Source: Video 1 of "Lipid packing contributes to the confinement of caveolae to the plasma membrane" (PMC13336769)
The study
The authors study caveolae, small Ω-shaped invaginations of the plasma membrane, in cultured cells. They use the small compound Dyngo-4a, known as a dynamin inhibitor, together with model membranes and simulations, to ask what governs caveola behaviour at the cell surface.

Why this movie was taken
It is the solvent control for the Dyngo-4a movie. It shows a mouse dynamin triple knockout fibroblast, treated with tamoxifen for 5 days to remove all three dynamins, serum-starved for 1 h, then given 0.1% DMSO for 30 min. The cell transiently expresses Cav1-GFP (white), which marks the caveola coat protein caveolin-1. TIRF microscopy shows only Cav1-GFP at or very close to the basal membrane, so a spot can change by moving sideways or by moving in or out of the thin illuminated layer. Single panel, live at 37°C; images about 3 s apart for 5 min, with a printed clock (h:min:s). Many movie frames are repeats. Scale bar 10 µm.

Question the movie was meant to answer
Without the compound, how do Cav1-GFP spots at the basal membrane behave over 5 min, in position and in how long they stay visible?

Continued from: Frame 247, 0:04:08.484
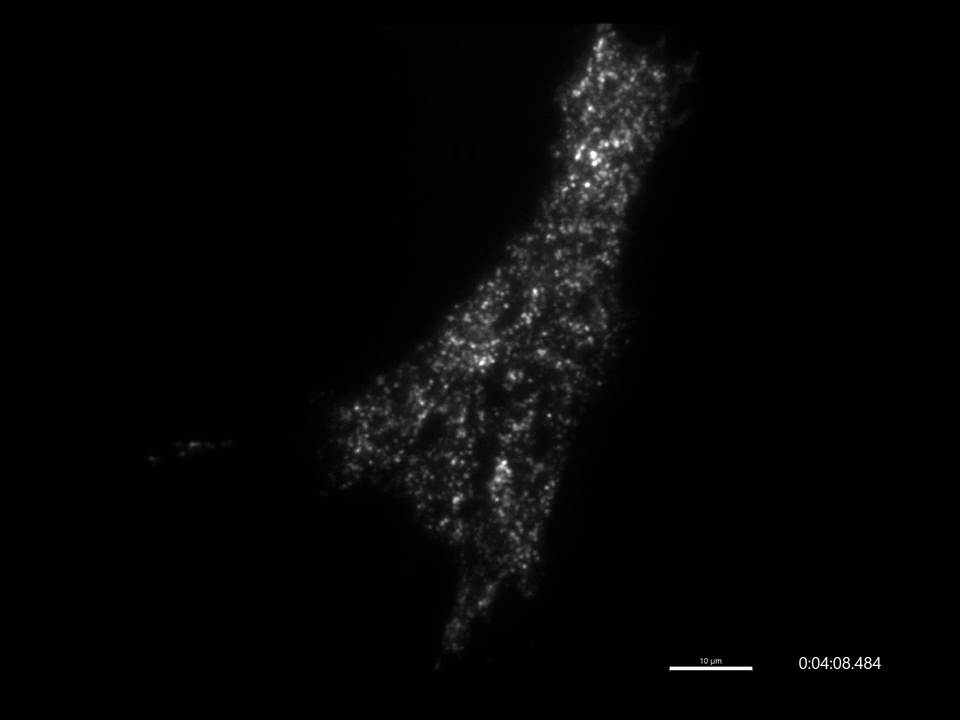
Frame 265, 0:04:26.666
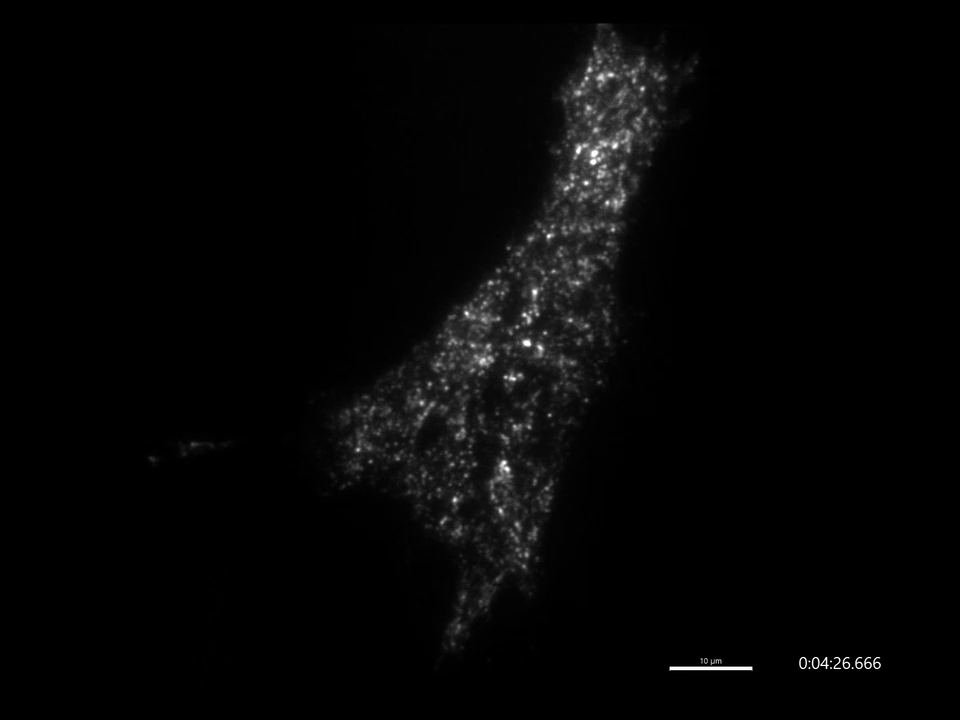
A Cav1-rich carrier now shows clear lateral transport, a behaviour scarcely seen so far among the bright assemblies. In the mid-body, a punctum not evident at 4:11 is present by 4:14, brightens and travels about 2 µm toward the cell's straighter side by 4:26 while becoming more compact. Its steps keep the same direction, at about 0.17 µm/s, and its immediate neighbours do not follow, so this is not cell drift. In other cells, Cav1-positive vesicles run along actin filaments at 0.2 µm/s or more and then dwell (PMC8800513); a vesicle or endosome arriving from deeper and moving along such a track would fit better than an anchored caveola cluster, though a short biased walk in the membrane is possible.

Elsewhere, an upper-arm punctum stays fixed but dims gradually from about 4:17, probably withdrawing or breaking up. The bright group left of the moving carrier also dims, while the small group below resolves into distinct puncta. The arm cluster and the upper dark-gap group persist, so long residence continues alongside exchange and movement.

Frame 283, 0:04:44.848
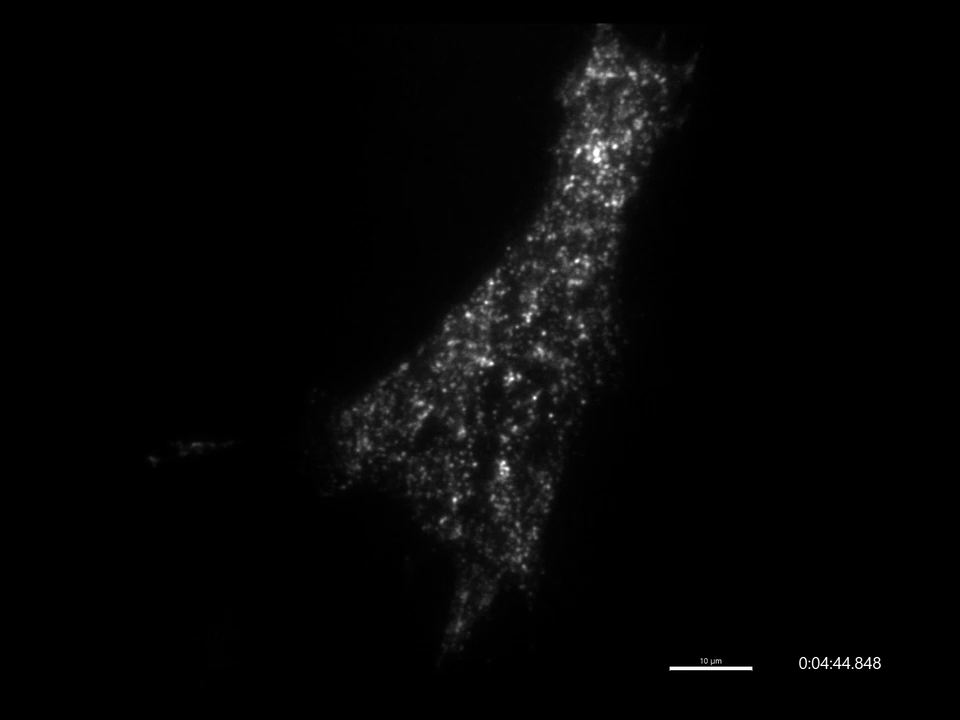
The Cav1-rich carrier stops travelling beside another assembly, contacts it and then disappears, so its directed movement was a short run. It stays almost still and very bright next to this dimmer neighbour through 4:32, and by 4:35 it stretches into a bridge that joins it. By 4:38 the carrier's own place is dark, while the neighbour remains as a diffuse patch no brighter than before. An endosome that tubulates and backs out of the TIRF layer would fit, as would a carrier that merges with the neighbour and spreads. In other work the caveolar coat stays intact through scission and fusion (PMC7054752), so the rapid dimming is weak evidence for fusion of a caveolar vesicle. A run that ends in a pause resembles the go-and-dwell motion of Cav1 vesicles on actin in other cells (PMC8800513).

Elsewhere, a bright mid-body punctum just above dims by 4:35, while one near the dark mid-body patches becomes bright by 4:41 and another emerges below the arm by 4:44. In the arm cluster, the central units draw together as an outer unit dims slightly by 4:44. The upper dark-gap group persists, so long residence still coexists with local exchange.

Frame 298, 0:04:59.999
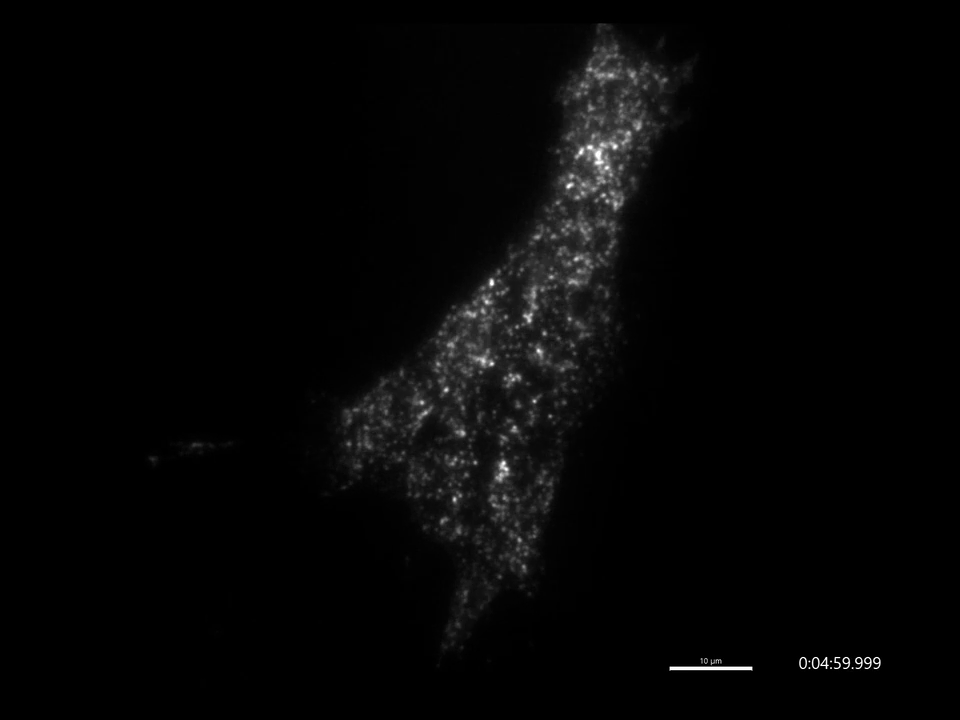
Caveolin-1 assemblies end the 5 min as they began, some held in place and others exchanging, so the cell shows no progressive arrest or loss of Cav1 under DMSO. The punctum that emerged below the arm by 4:44 has already dimmed by 4:50. A mid-body assembly is brightest at 4:50 and weaker at 4:59. At the left margin of the mid-body, an assembly gains brightness by 4:56 and is compact at 4:59, while one at the arm's inner edge also brightens. Two isolated puncta in Cav1-poor patches dim with little displacement, suggesting inward movement or break-up; one of them is the lone punctum first seen at 0:48, still visible after more than four minutes.

The arm cluster rearranges without dispersing, and it and the upper dark-gap group have lasted the whole movie. They are the exception: most bright puncta present at the start no longer have a comparably bright counterpart at their old places. The baseline is therefore continuous local turnover, with residence from seconds to minutes, little lateral movement while most assemblies are visible, and rare directed runs. If the knockout is complete, dynamin is not required for this turnover; Cav1-GFP alone cannot show how much of it is scission.

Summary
This fibroblast keeps many caveolin-1 assemblies at its basal membrane under DMSO but continually exchanges and rearranges most of them. In other work, caveolin, cavins and cholesterol shape the caveola, EHD2 stabilises its neck, and a minority detach and return. Here the broad Cav1 pattern and total signal last from 0:00 to 5:00 while individual bright assemblies turn over. The large arm cluster and the upper dark-gap group remain throughout, although their members rearrange; the arm cluster opens into a ring at 3:01 and separates into distinct units by 3:44. A lone punctum stays within about 1 µm from 0:48 to the end. Other assemblies fade in place over 10–15 s (3:53–4:08), shed part of their signal in one step (the one at the arm's base at about 1:10), or appear for only seconds (1:24–2:10). One makes a directed run at 4:14–4:26. Bright assemblies are probably caveola clusters or Cav1-rich endosomes, and losses probably inward movement or dispersal. If the knockout is complete, this turnover does not require dynamin.

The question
Largely answered for bright spots. Without Dyngo-4a, most bright spots move little between images but do not stay for the whole movie. About 58% still have a comparably bright spot within 0.5 µm after 27 s, about 40% after 1 min and about 20% after 4.5 min, against 7–8% by chance; counting spots that dimmed by up to half gives about 79%, 61% and 34%. Focus stays steady and the small cell drift does not explain the loss. Individual visits range from a few seconds, through about 20 s (2:46–3:10) and 40 s (0:06–0:48), to more than 4 min. A few spots drift by 0.5–0.7 µm, and one travels about 2 µm (4:14–4:26). In the paper's Dyngo-4a movie the same test gives 92%, 87% and 62%, so spots there are far more fixed. This is one cell per condition, dim puncta are too crowded to follow reliably at 3 s intervals, and Cav1-GFP cannot separate inward movement from break-up or fast slides.

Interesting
1. Bright clusters rearrange without dispersing, and ring-like forms appear in the dark-gap group (1:18) and the arm (3:01). They could be caveola rosettes or Cav1-rich endosomes, and overexpressed Cav1 can accumulate in late endosomes in some cells (PMC4921483). I am confident of the remodelling, unsure of the identity. Correlative electron microscopy, or imaging with cavin-1 and an endosome marker, would tell.

2. One site at the arm's outer edge loses and regains bright Cav1 several times (0:09–2:22), then loses it by 2:43. It could be a retained endosome changing depth or a preferred docking site. Confidence in the recurrence is moderate to high, in the cause low. Combined TIRF and deeper imaging, or local photobleaching, would separate these.

3. A carrier moves at about 0.17 µm/s, stops beside another assembly, stretches across to it at 4:35 and is gone by 4:38, leaving the neighbour no brighter than before. It could be go-and-dwell transport on actin, as described in other cells (PMC8800513), ending in tubulation, merging or withdrawal. Confidence in the movement and contact is good, in a motor low, from one event. Imaging with labelled microtubules and actin, with acute depolymerisation of each, would test it.

